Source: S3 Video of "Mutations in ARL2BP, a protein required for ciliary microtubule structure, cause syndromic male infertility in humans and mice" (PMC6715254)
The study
The authors examine patients with variants in ARL2BP, a gene previously linked to retinal degeneration, and Arl2bp knockout mice. They look at sperm and at several other ciliated tissues and cells to ask where the protein is needed.

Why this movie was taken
It is the wild-type reference for live imaging of airway cilia; two companion movies show knockout trachea. Trachea was dissected from a wild-type mouse and placed in a glass-bottom dish filled with PBS containing microbeads, which serve as visible tracers in the fluid around the ciliated tissue. The movie is a single greyscale panel, with no fluorescent marker described and no labels in the frames. The file has 40 frames of 1024 by 1024 pixels. The imaging mode, frame interval, total duration and scale are not given, and there is no printed clock or scale bar.

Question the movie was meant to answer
What do the cilia of normal trachea do over time, and how, if at all, do the microbeads in the surrounding fluid behave?

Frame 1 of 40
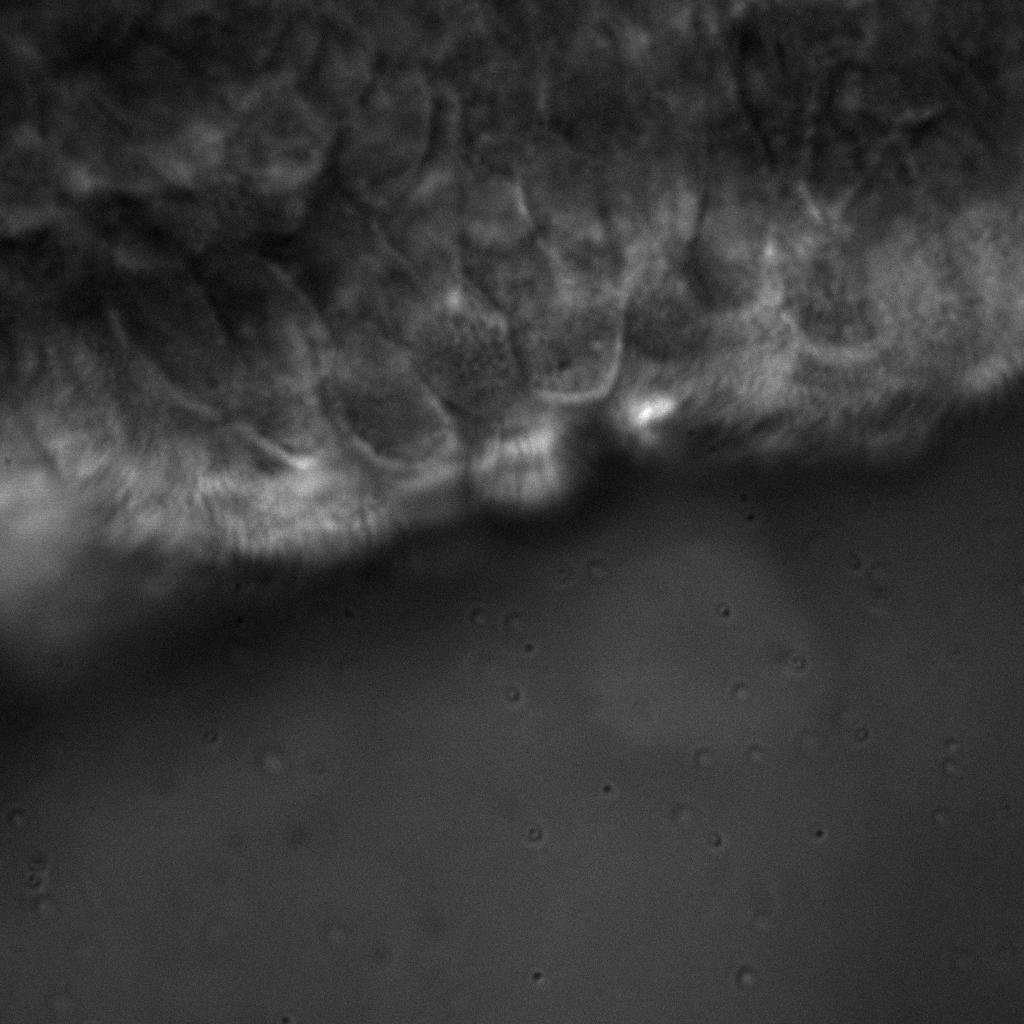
The tracheal epithelium is seen edge-on, with its luminal surface facing bead-laden PBS. Rounded cell apices are outlined by refractive-index contrast, and beyond them multiciliated cells carry a dense fringe of fine, roughly parallel cilia. The fringe is interrupted near the middle, where a short isolated tuft stands beside a bare notch; secretory cells typically sit between ciliated ones in mouse trachea, but damage from dissection could also leave such a gap.

In normal airway, each motile cilium is a 9+2 axoneme anchored by a basal body. Axonemal dyneins use ATP to slide the doublets, bending the cilium many times per second in a fast effective stroke and a slower recovery stroke. Because neighbours beat in a shared direction, they drive fluid and mucus along the surface. ARL2BP binds the small GTPases ARL2 and ARL3 and has been linked to cilia-related structures, so the wild type sets the baseline for asking whether airway cilia need it.

Here the cilia are present, long and abundant, and their tips lean differently along the fringe, which would fit different phases of a beat. Beads are scattered through the fluid at several depths, without obvious streaks. A single frame cannot show beating or flow; successive bead positions will test for both.

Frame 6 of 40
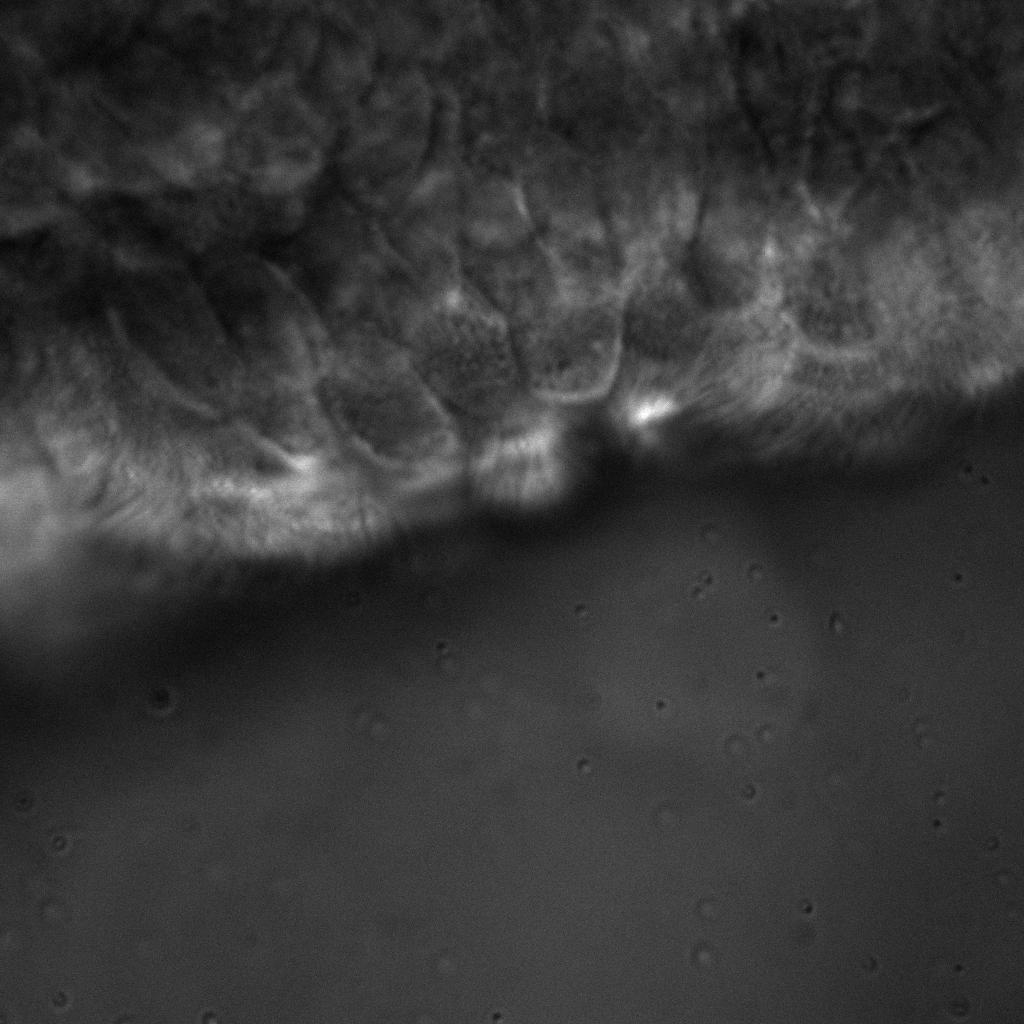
The ciliated cells are beating and appear to be moving the surrounding fluid. The cell outlines and apices stay in register, yet the cilia on both sides of the notch keep changing lean and spacing. This fits repeated bending by axonemal dyneins rather than tissue drift. With no frame interval, and possibly less than one sample per beat, neither beat frequency nor stroke direction can be read.

The beads now add evidence of flow. Two neighbouring beads below the larger fringe travel together, obliquely toward the epithelium and away from the notch. One steps further per frame as it nears the cilia, and it sharpens then blurs, so it also moves in depth. Beads farther out shift mostly the same way, but several-fold less. That gradient and directedness argue against Brownian motion or uniform drift in the dish. Cilia probably propel fluid along the surface and draw replacement fluid inward, although background convection could contribute. The isolated tuft changes little.

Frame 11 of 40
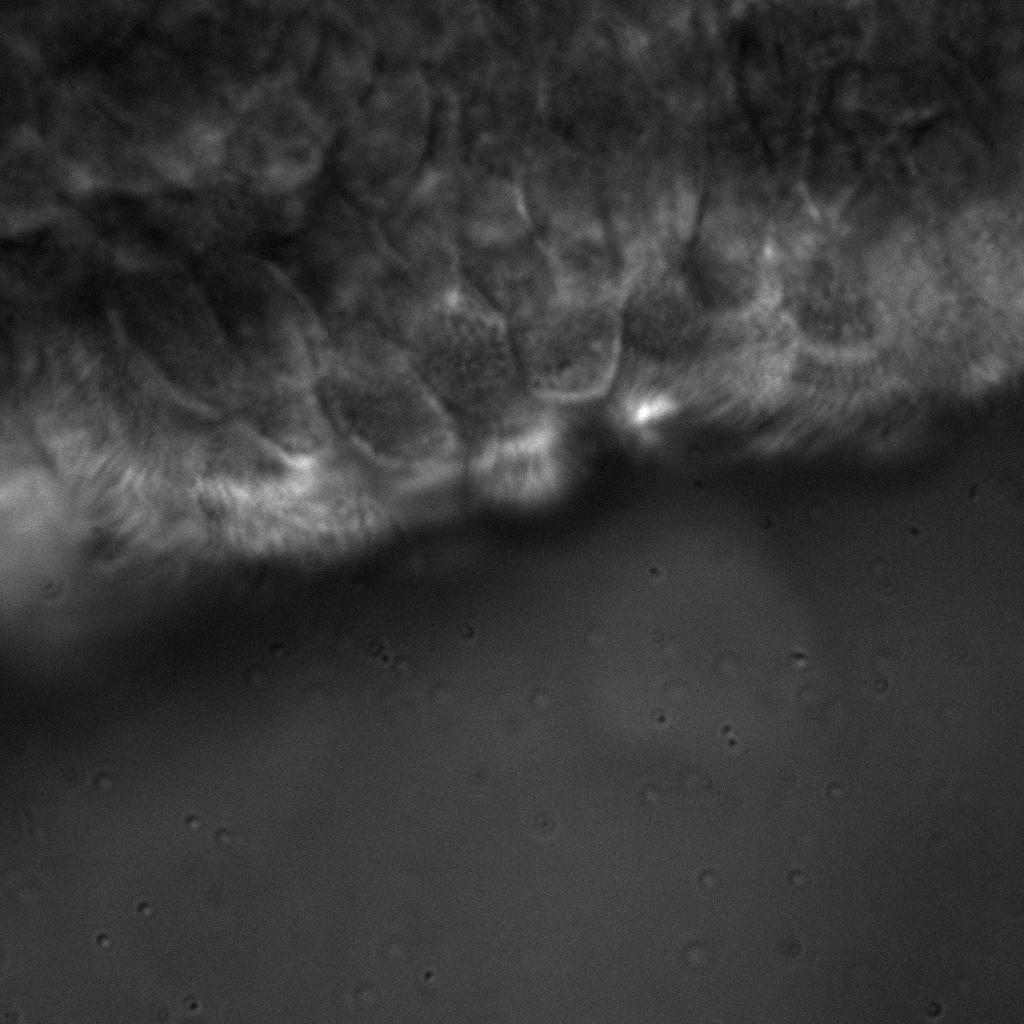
The ciliated cells keep beating, and the fluid keeps moving one way along the epithelium. Cilia on both sides of the notch rearrange from frame to frame. By now those at the far end of the larger fringe are fanned into bundles, and those across the notch sweep out as slanted strands. Such local differences mean neighbouring cells are at different beat phases; a metachronal wave is possible, but this sampling cannot establish one. Among the cilia of the larger fringe, a faint double-lobed shadow creeps slowly away from the notch, keeping its place far better than any cilium does. It is probably an out-of-focus body in or behind the ciliary layer.

One bead passing the larger fringe advanced by long, similar steps, obliquely toward the cilia and then nearly parallel to them. Deeper beads mostly crept the same way, and beads near the other fringe appear to move toward the notch. Flow therefore crosses the gap rather than radiating from it, which fits a shared stroke direction set by aligned basal bodies. A few beads barely moved or drifted slightly outward, so the inward draw proposed earlier is not uniform; recirculation in the dish is possible. The isolated tuft remains still, perhaps damaged or immotile.

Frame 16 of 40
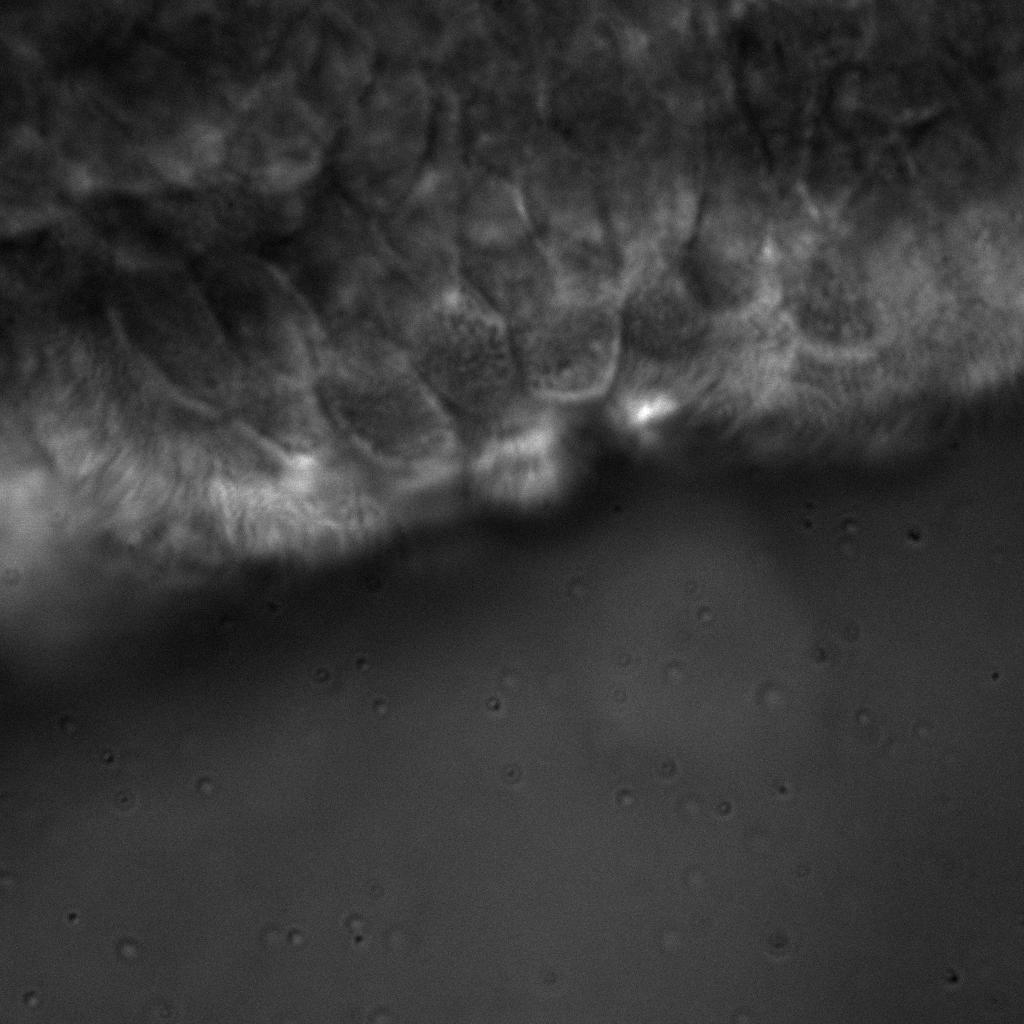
The ciliated cells keep up a sustained, one-way transport. A bead in the open fluid well out from the larger fringe moved obliquely toward the epithelium and away from the notch in every step. Its last step was the longest, as it came nearer the cilia. A closer bead, where I can follow it, took somewhat longer steps on the same heading. Neither steps backward, although a neighbouring bead edged outward once before turning in again. At this scale viscosity dominates, so a reciprocal motion would return the fluid to its start; steady net drift therefore suggests unequal effective and recovery strokes, although the strokes themselves are not resolved.

The cilia of the larger fringe regrouped repeatedly, and the slanted strands across the notch became less distinct. The mottled patch toward the far end of the larger fringe is not only overlapping tips: its dark lobes persist from frame to frame and creep slowly away from the notch, so it is probably the out-of-focus body, moving many times more slowly than the beads outside it. The cell bodies held their positions. One bead near the second fringe barely moved in the last step, so transport is still uneven. The isolated tuft stays unchanged, which favours immotile cilia or trapped material, but motion along the line of sight remains possible.

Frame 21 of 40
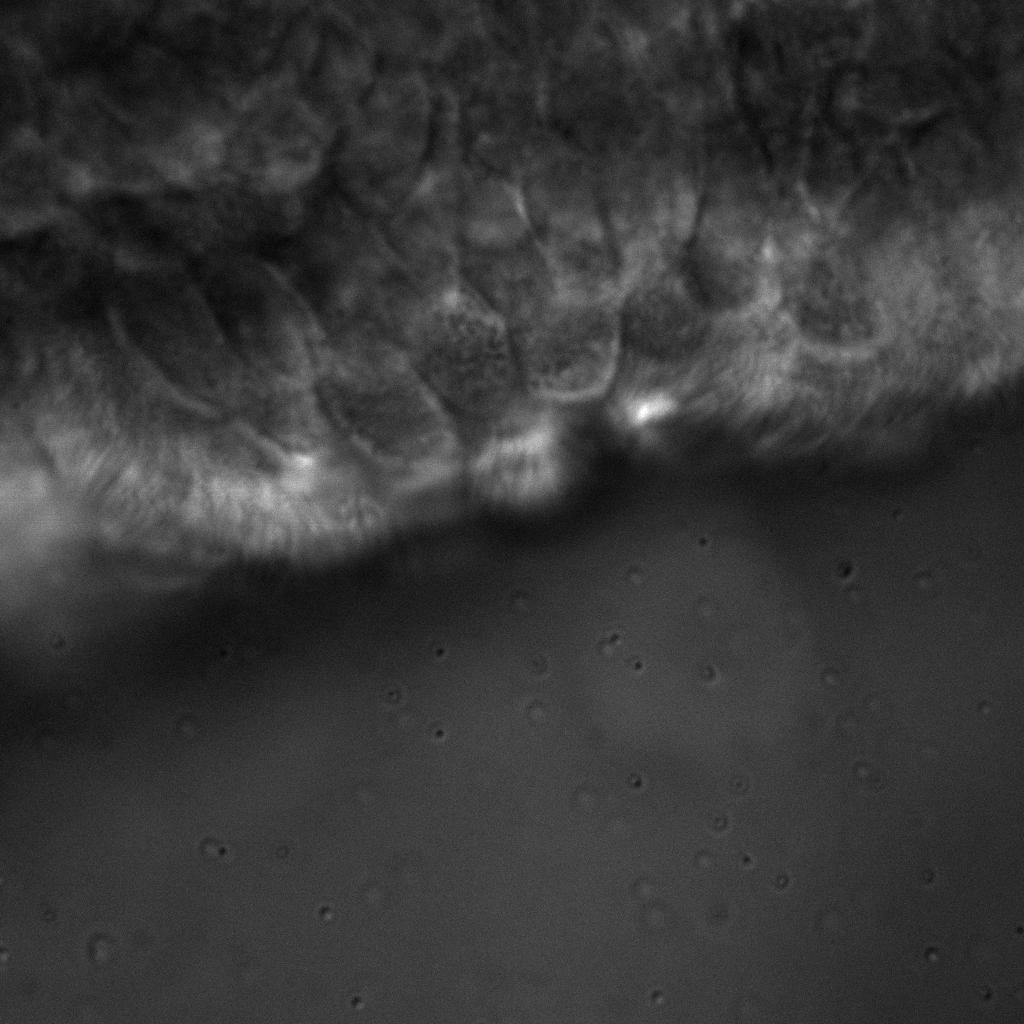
The ciliated cells are still beating and still driving fluid in one net direction. On the near side of the larger fringe, a cluster of beads moved steadily toward the cilia and away from the notch, and had largely passed out of this region by the end, while fresh beads followed from the notch side. That replacement indicates a continuing stream rather than a single displaced pocket of fluid. Beside them, the dark patch among the cilia keeps creeping the same way and now shows a pale, curved lower edge beyond the tips. That edge makes a rounded body likely, held among the cilia or lying at another depth while the fluid streams past.

Across the notch, a dark bead near the other fringe travelled toward the gap but edged away from the epithelium, and its last step was short. It may be entering slower fluid farther from the cilia, or beside a gap with little active drive; a change in depth could also shorten the apparent path.

The slanted ciliary strands there became distinct, faded and returned, as expected if cilia revisit similar beat postures, although sparse sampling could alias that rhythm. Cell bodies and the isolated tuft held still, so the tuft still shows no sign of contributing to transport.

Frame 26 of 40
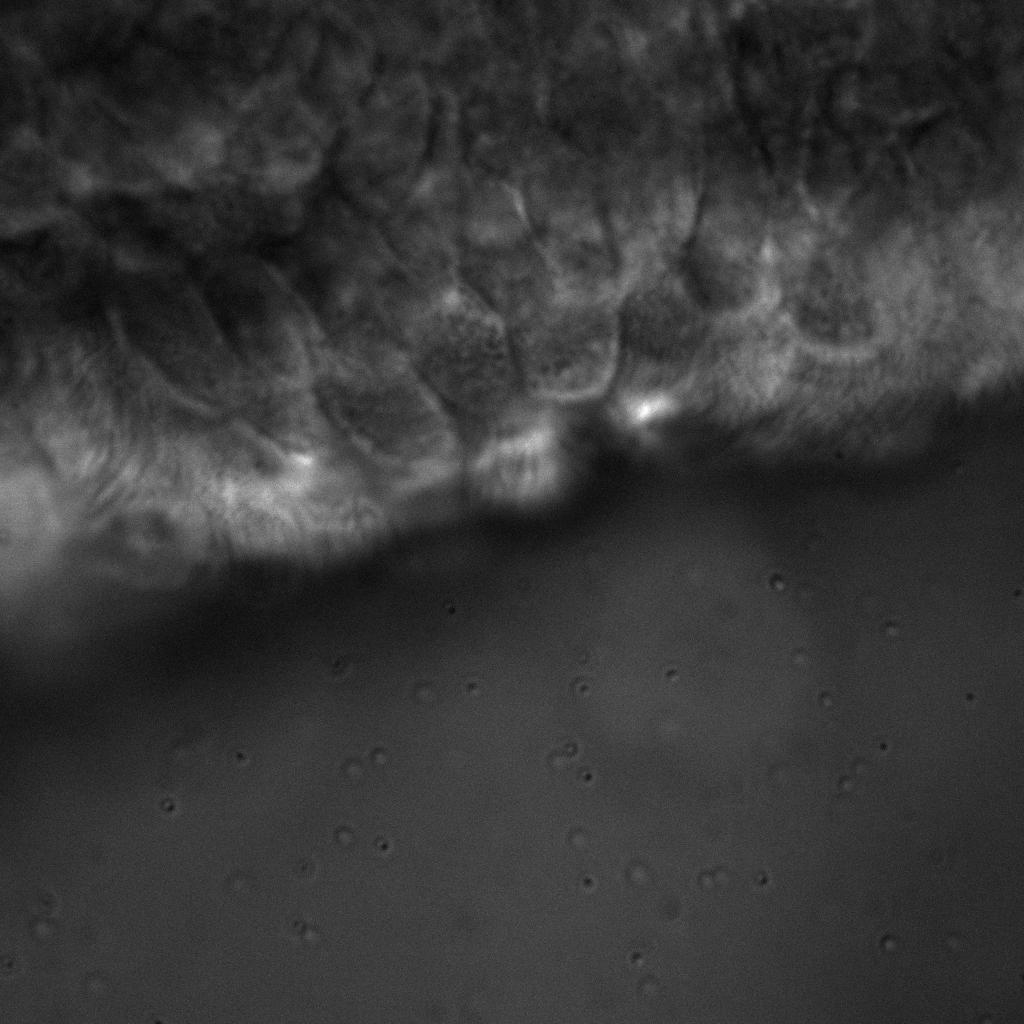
The ciliated cells keep driving one-way flow, and the rounded body among the cilia of the larger fringe is coming into clearer view. About as wide as a neighbouring cell, it changes over several frames from a faint haze to a ring against the ciliary tips, and by the last frame its ring is again less distinct. It creeps away from the notch by only about a fifth of its own width across these frames, while cilia beside it continue to shift. It is probably a detached epithelial cell or clump of debris moving toward focus. Its changing interior could reflect rolling under ciliary strokes, or only a change in depth. Its slow progress while beads stream by suggests contact with cilia or mucus, or a place in slower fluid.

In the fluid beyond the larger fringe, a sharp bead overtakes a blurred neighbour, so velocity appears to differ with depth: shear, which rigid drift of the bath would not produce. Across the notch, another bead moves toward the gap while edging away from the epithelium, supporting a locally outward path there. The cell bodies and isolated tuft remain still.

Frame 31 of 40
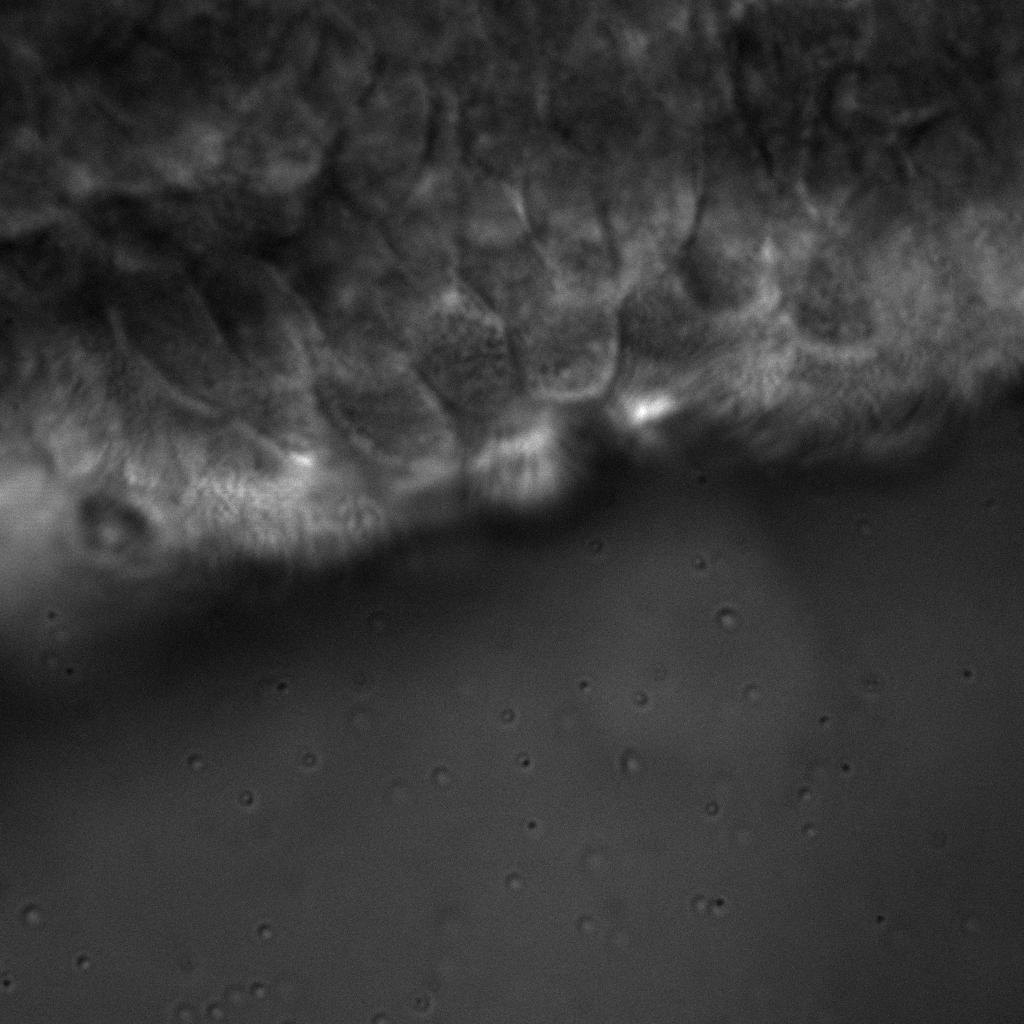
The ciliated cells sustain transport, and the rounded body still creeps along with it. Its outline breaks up, then re-forms as a dark rim around a bright centre, while it shifts by about a third of its own width away from the notch, in steps that lengthen toward the end. Nearby beads go the same way several times faster, so the body is probably held back by contact with cilia or mucus; the changing ring could be rolling or refocusing. A second dark body enters at the far end of the other fringe in the last few frames and inches toward the notch, so both fringes now have large cargo.

The fluid's path is clearer. Across the notch, two beads head toward the gap and away from the epithelium; opposite the gap, one travels almost parallel to the tissue; beyond it, beads turn in toward the larger fringe. This arched route suggests fluid passing around the tuft and gap, or a wider recirculation, rather than simple parallel flow.

Cilia on both sides keep rearranging, with long curved strands now distinct across the notch. The tuft remains still.

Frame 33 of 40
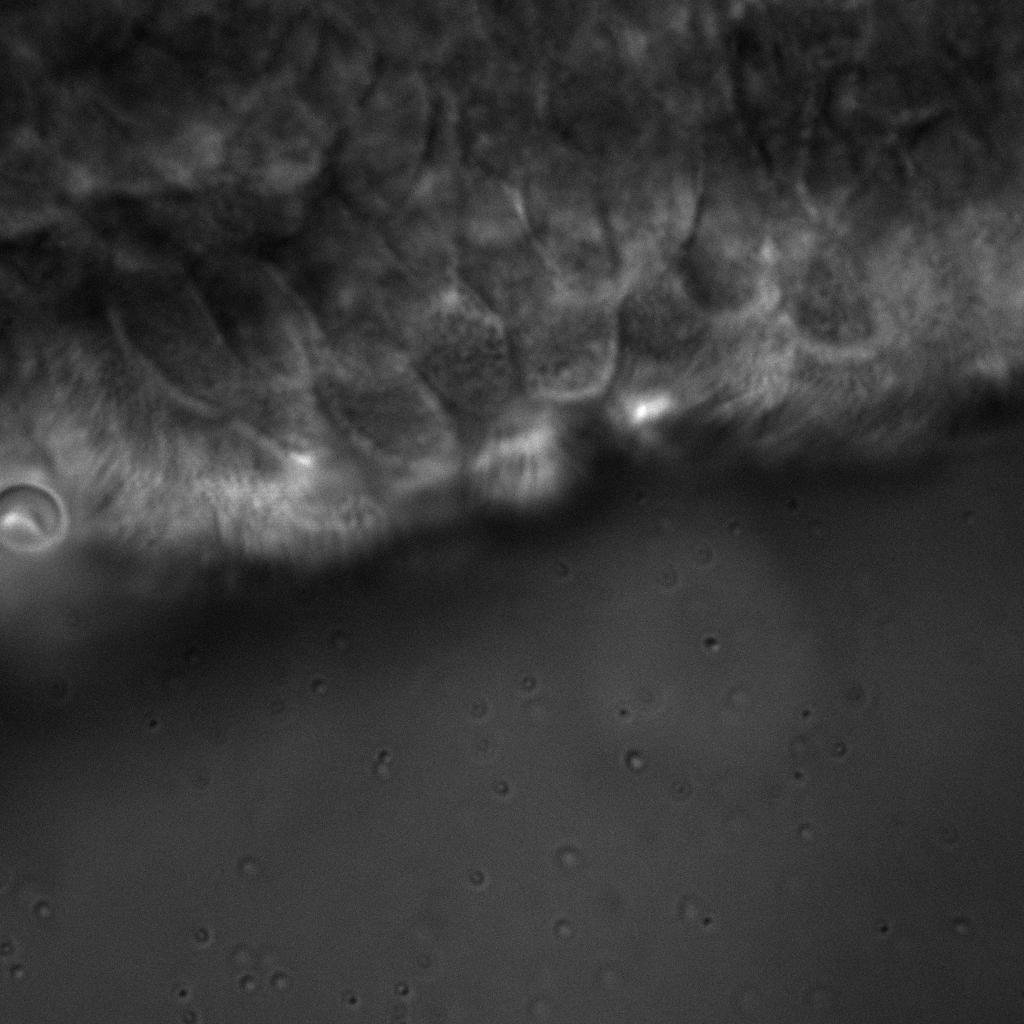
The ciliated cells now carry the rounded body quickly along their surface, away from the notch. Its first step was about a quarter of its own width; the next was nearly a full width, longer than the apparent steps of beads in the fluid farther from the cilia. A long creep has therefore ended within two frames. A cilium or mucus contact may have let go, or the body may have entered faster flow as it changed depth, since it also sharpened into a smooth, refractile ring at the same moment. That outline makes a loose clump of debris less likely and favours a detached, swollen cell or membrane vesicle, though a bubble or droplet remains possible.

At the far end of the other fringe, the second dark body moves farther into view, also toward the notch.

Where the first body had been, splayed cilia are visible, their arrangement changed again, so its passage did not stop them. Opposite the gap, a bead edged outward in short steps, while one far out barely moved; drive is therefore strongest near the fringe and weak at a distance. The tuft is still motionless.

